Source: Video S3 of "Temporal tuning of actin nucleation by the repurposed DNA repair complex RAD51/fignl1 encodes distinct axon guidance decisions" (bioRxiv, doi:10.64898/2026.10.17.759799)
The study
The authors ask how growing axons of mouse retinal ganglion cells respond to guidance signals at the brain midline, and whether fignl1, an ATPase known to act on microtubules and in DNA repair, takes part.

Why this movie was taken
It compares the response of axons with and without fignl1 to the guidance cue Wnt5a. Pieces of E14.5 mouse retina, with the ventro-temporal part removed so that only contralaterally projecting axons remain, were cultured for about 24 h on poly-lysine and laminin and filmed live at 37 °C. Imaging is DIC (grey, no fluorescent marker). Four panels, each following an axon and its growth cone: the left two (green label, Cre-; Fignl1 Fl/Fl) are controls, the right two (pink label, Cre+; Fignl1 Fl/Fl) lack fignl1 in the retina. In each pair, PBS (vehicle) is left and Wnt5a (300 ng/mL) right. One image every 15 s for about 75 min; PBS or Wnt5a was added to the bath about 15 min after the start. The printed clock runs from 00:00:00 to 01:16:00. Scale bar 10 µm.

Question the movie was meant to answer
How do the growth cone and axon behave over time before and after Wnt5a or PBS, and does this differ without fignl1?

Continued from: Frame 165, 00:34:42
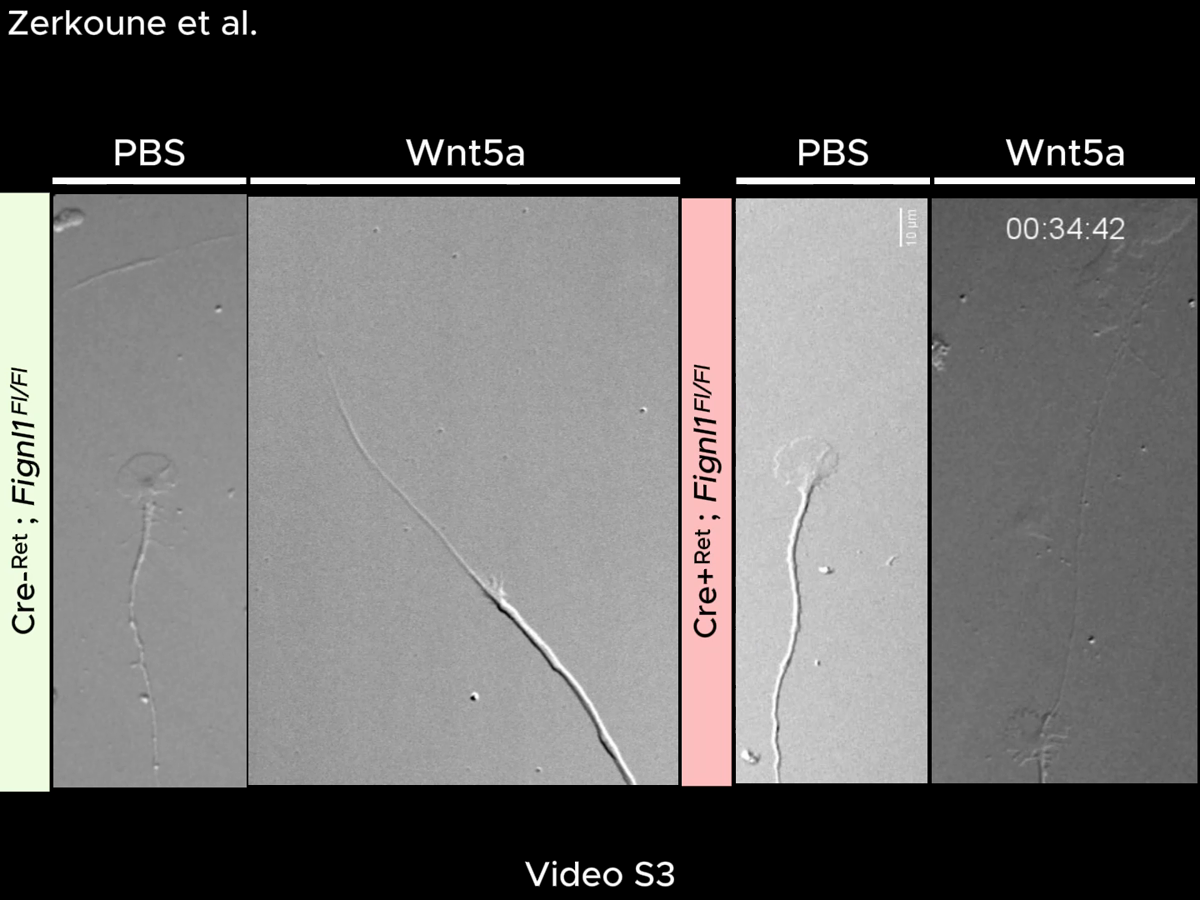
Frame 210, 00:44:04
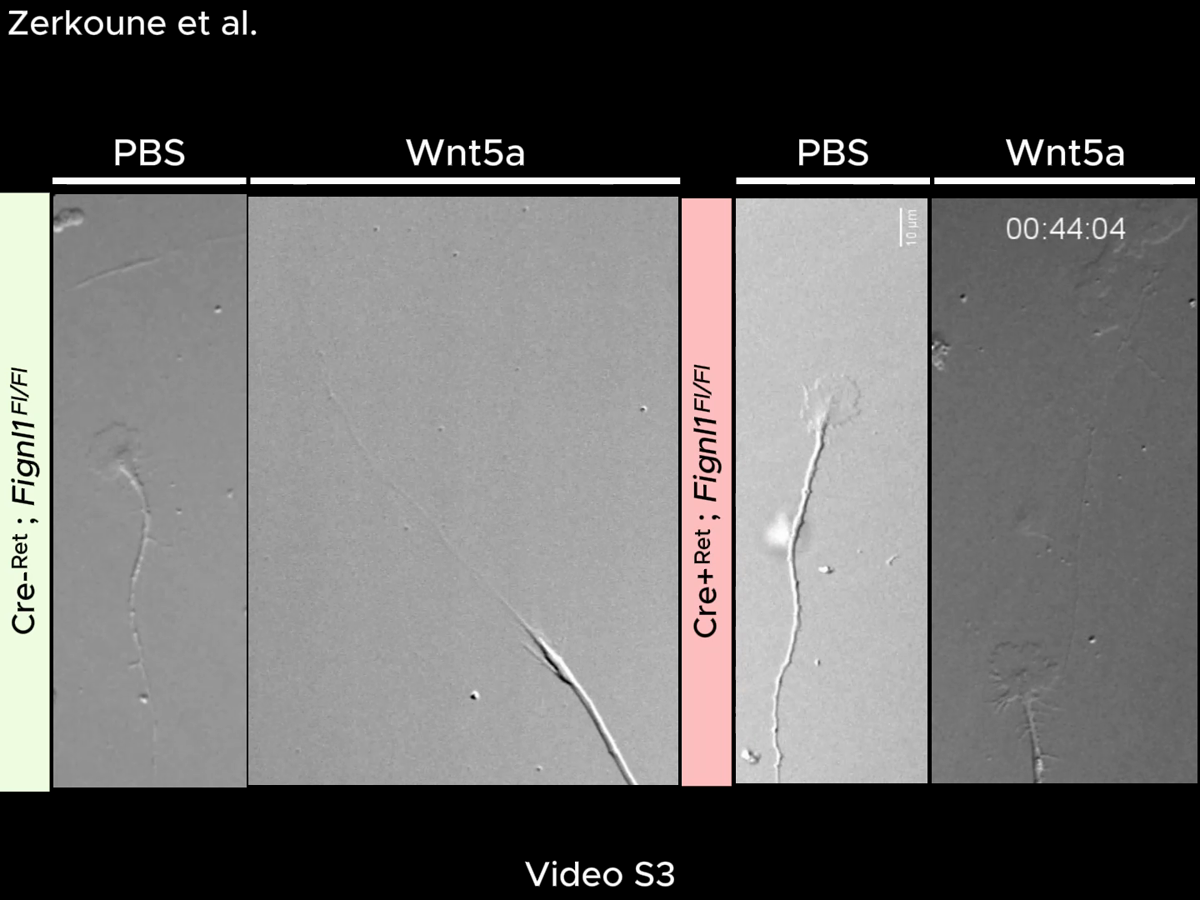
The two Wnt5a axons now part ways: the mutant converts its renewed protrusion into growth, while the control does not. The mutant's rebuilt cone advances fairly steadily, about 15 µm at 1.5–2 µm/min, within the range of the axons before cue addition. New shaft forms behind it, densely fringed with fine filopodia, so microtubules are probably re-entering and bundling in the neck. It grows beside the fading strand rather than back along it, so this is fresh extension on laminin.

The control's side fingers come and go while its shaft end holds until about 41 min. The end then withdraws roughly 10–15 µm and thickens into a spindle, so the earlier stall was a pause. Its trailing strand thins, consistent with more cytoplasm draining backward. Protrusion without enough traction or microtubule support could explain this failure.

Loss of fignl1 might shorten the response, but one axon per condition, or a bundled control, leaves this open. Both PBS axons advance about 10–16 µm, the control while turning.

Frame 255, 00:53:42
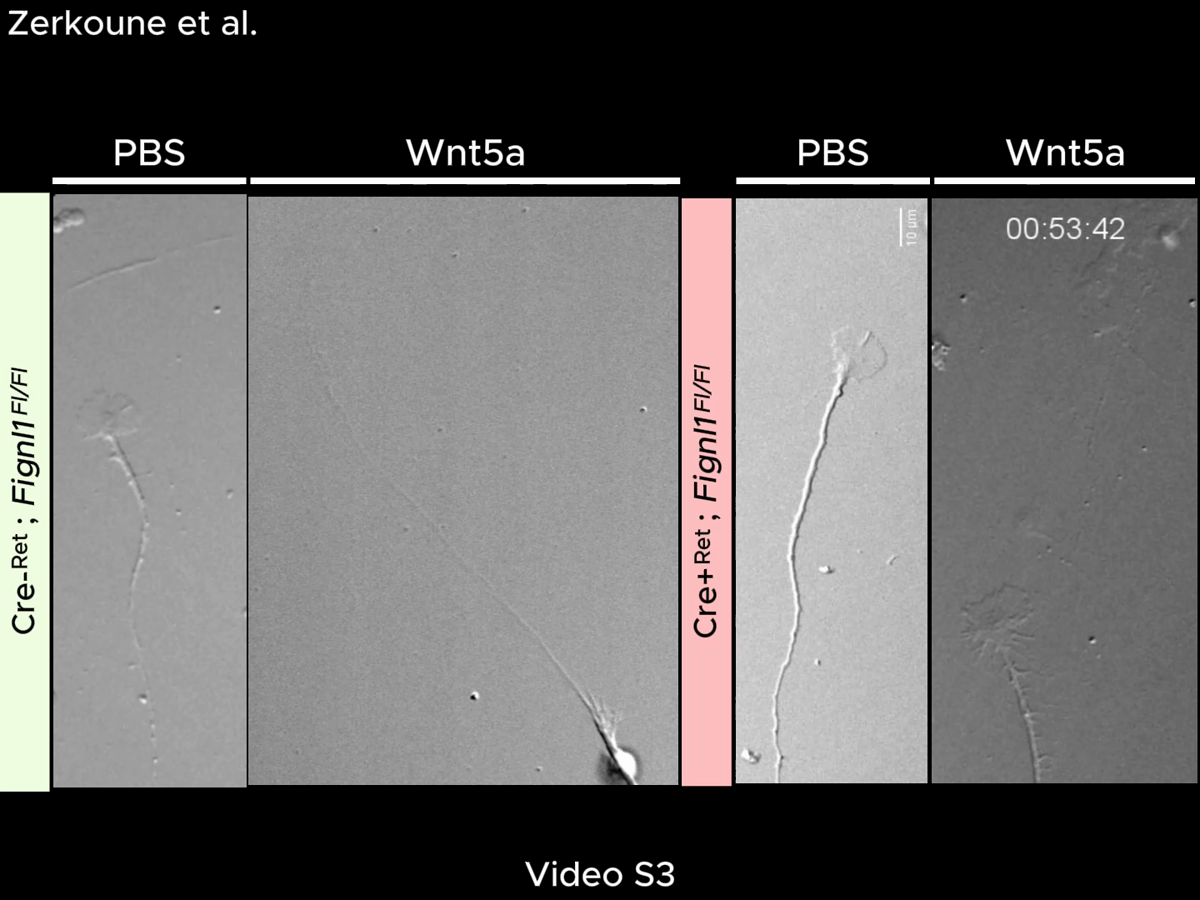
The divergence between the two Wnt5a axons widens: the control keeps retracting while the mutant keeps growing. The control's shaft end withdraws about 27 µm at a nearly steady 3 µm/min, slower than its first retraction, so the earlier stalls were only pauses. Fine fingers persist around the end and a thin strand still trails ahead, so the cell can protrude and leave membrane attached, but pulling forces or loss of microtubule support probably outweigh traction. A round body, perhaps a loose cell, drifts in, reaches the shaft by about 47 min and then moves back with it. Retraction was already under way, so contact did not start it, though it could add drag or local damage.

The mutant's cone advances roughly 14–16 µm, turning slightly, and spreads into radiating fingers. Its dense neck fringe thins to sparse spines, consistent with the neck consolidating into shaft. The PBS control advances about 9 µm and the PBS mutant about 14 µm, the latter undisturbed by another loose body that floats past its cone. This fits shorter-lived retraction without fignl1, but one axon per condition cannot establish it.

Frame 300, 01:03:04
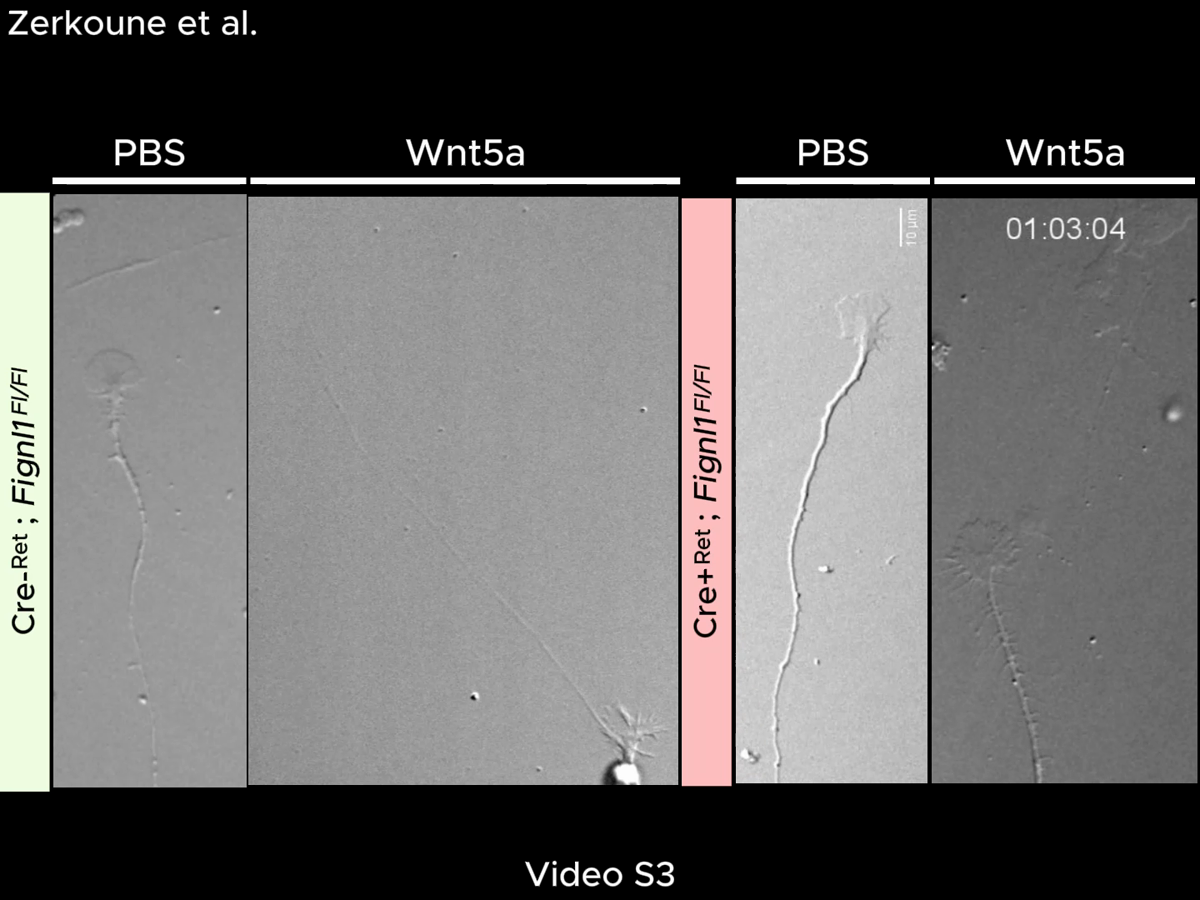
The control given Wnt5a stops retracting and starts rebuilding a growth cone, so its response also looks reversible, about 20 min or more later than the mutant's recovery. Its shaft end slows after 55 min and stops by about 58 min. Thin veil and fine fingers already open beside the trailing strand from about 56 min, before the withdrawal has quite ended, and then multiply into a fan. The fan spreads roughly 10 µm sideways with little forward gain, so actin protrusion has probably recovered before microtubules push new shaft behind it. The round body still sits against the shaft and may hinder regrowth.

The mutant given Wnt5a advances about 17 µm, or nearly 2 µm/min, keeping its radiating cone, whose edge now meets a small flattened patch on the substrate without stalling. Short filopodia again line much of its new shaft, so the consolidation suggested in the last note was incomplete. Both PBS axons advance about 9–11 µm with their veils spread, the control also putting out side spines at its neck.

The contrast is therefore better read as a difference in retraction duration than as lasting collapse versus recovery, still from one axon each.

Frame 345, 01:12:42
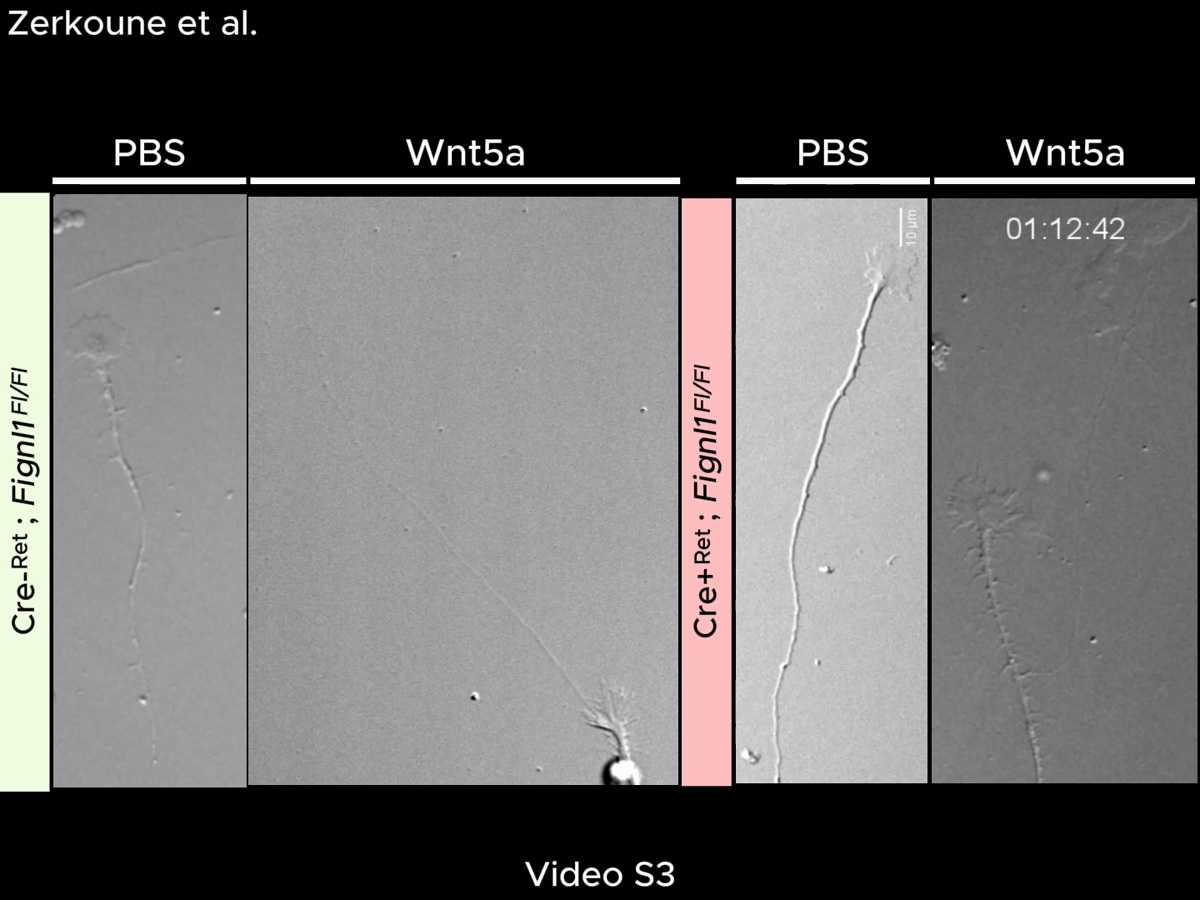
The control given Wnt5a now turns its rebuilt cone into growth, so its recovery extends beyond local actin protrusion. Its fan swings from sideways to forward and advances about 6–8 µm, leaving a short stretch of thick shaft with side spines where mainly fine fingers stood before. Microtubules are probably refilling the neck, though DIC cannot show them directly. The round body stays against the shaft without stopping this growth, weakening the suggestion that it blocks recovery. Net gain is still below 1 µm/min and small beside the retraction.

The mutant given Wnt5a advances roughly 12–14 µm, keeping a splayed cone and a filopodia-lined shaft. The PBS control gains about 8–9 µm as its cone grows fingers, smooths and spreads again; the PBS mutant gains about 12–15 µm, with thick shaft moving into a thinning, ragged veil after 01:10:56.

All four axons are therefore growing, supporting transient Wnt5a retraction in both genotypes, with later recovery in this control.

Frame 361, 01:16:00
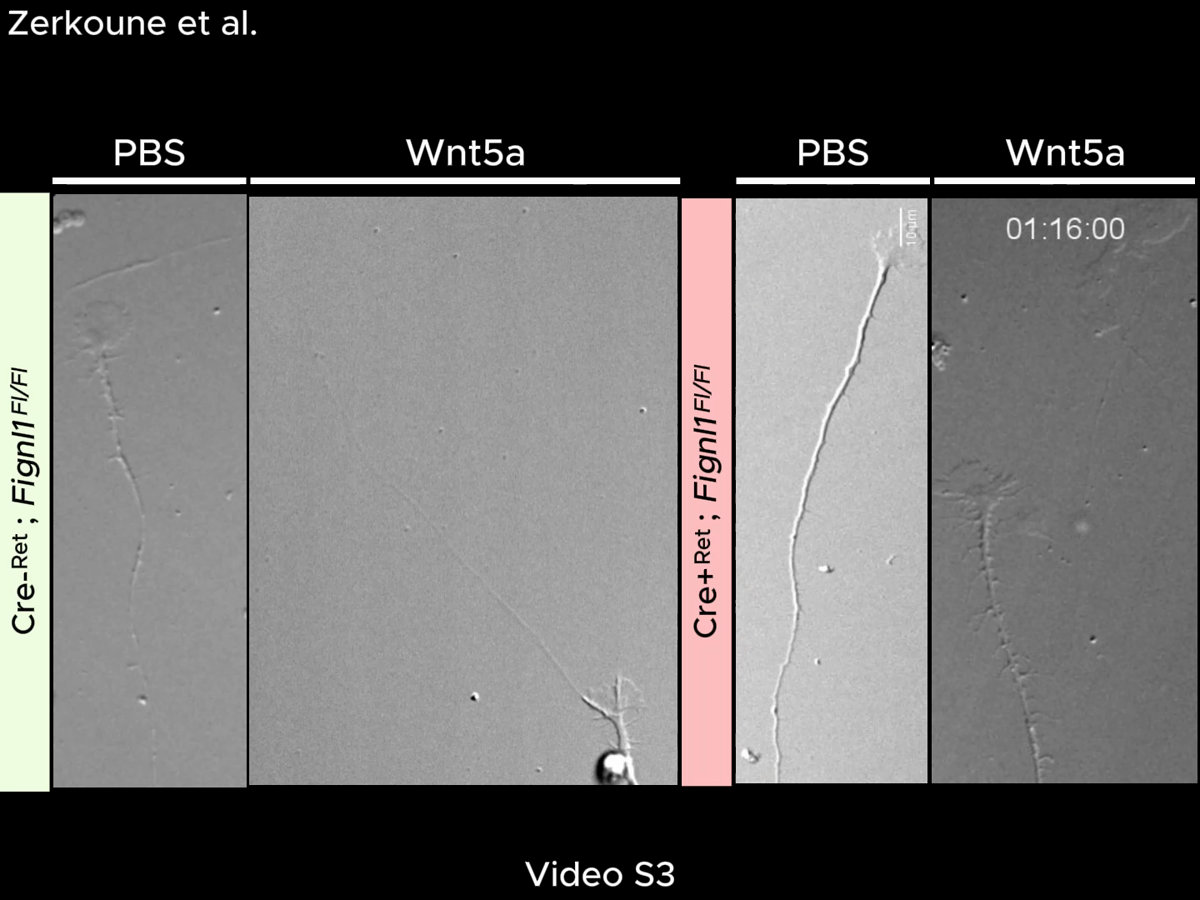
The film ends with three axons extending and the control given Wnt5a mostly reorganising. That control's fine-fingered fan resolves into a fork: one process thickens and lengthens by about 5 µm onto the line of the trailing strand, while another points forward beside a thin, branched veil. Forward gain in the fan itself is only a micron or two. Cytoplasm, probably with microtubules, is apparently entering a few selected protrusions while others withdraw, so growth direction may not yet be settled. Over 100 µm of faint strand still marks the path it lost.

The mutant given Wnt5a gains roughly 4–6 µm as its cone tilts and its shaft keeps side filopodia, yet it remains tens of microns short of the flattened structure it left. The PBS mutant's thick shaft advances about 5 µm into a ragged veil, and the PBS control gains 3–4 µm, nearing another fibre.

Wnt5a was therefore followed by collapse and retraction in both genotypes, but the fignl1-deficient axon resumed sustained growth sooner. That fits fignl1 prolonging the response, perhaps through microtubules or actin, although single axons and unlabelled imaging cannot establish it.

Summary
A retinal axon extends when actin-driven protrusion, traction on laminin and microtubule consolidation outweigh contraction. Before the cue, all four axons advance, typically at 1–3 µm/min with pauses and reshaping, so loss of fignl1 does not prevent growth. After the addition at about 15 min, both PBS axons keep their cones and advance to the end.

Wnt5a tips the other two axons into collapse and then retraction within minutes. Both cones lose their veils and show stiff radiating fingers by about 15:30–16:00. The control cone narrows by 17:13 and thick cytoplasm withdraws by 18:44, slowing near 34–41 min and stopping at about 58 min, some 150 µm back. The mutant's fingers fold together between about 17:30 and 19:00; its shaft then withdraws roughly 120–130 µm, at up to 12–13 µm/min or slightly faster, but it rebuilds its cone from about 32 min and then extends at 1.5–2 µm/min. The control spreads a new fan from about 56–58 min and gains a few microns by 01:12:42. Retraction probably combines actomyosin contraction with loss of microtubule support, and recovery the reverse, but neither polymer is visible in DIC.

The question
The movie answers this partly. Wnt5a, but not PBS, is followed by retraction in both genotypes, as 00:14:56 and 00:25:04 show, so fignl1 is not required to start it; the cones collapse almost together, and the mutant shaft lags by only about two minutes. The genotypes differ in duration: at 00:53:42 the mutant has a spread, advancing cone while the control is still withdrawing, and at 01:16:00 the control has only a forked cone with little regrowth. This fits fignl1 prolonging the response; loss of its relative fidgetin-like 2 likewise attenuated growth cone retraction from inhibitory molecules in sensory neurons (PMC8262307). However, each condition has one axon, the mutant had contacted a flattened structure, a round body touched the control, and the control shaft may be a bundle. The movie cannot show reproducibility or whether fignl1 acts through microtubules or actin.

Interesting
1. Growth resumes although no washout is described. The axons may desensitise, for example by internalising receptors, or Wnt5a may be depleted. Recovery is clear in the mutant and modest in the control; its cause is unknown. A second Wnt5a dose, transfer of used medium to fresh axons and surface receptor imaging would separate these.

2. In both Wnt5a axons the shaft moves back more near the tip than nearer the explant: about 38 against 17 µm at two marks on the control, and about 31 against 20 µm on the mutant. Both shafts therefore compact as they withdraw, and the mode of shortening looks shared even though speed and duration differ. The movements are clear, but whether contraction, microtubule loss or drainage of cytoplasm drives them is not. Labelled microtubules and mitochondria, with blebbistatin, would test this.

3. Retracting axons leave long strands that persist to the end of the film, yet the mutant regrows beside its strand. Adhesion may outlast shaft support without the strand guiding regrowth, although one process of the control's late fork does lie along its strand. I am fairly confident of the paths, but not of what the strands contain. Membrane and tubulin labels, varied laminin density and laser cutting of strands could test this.

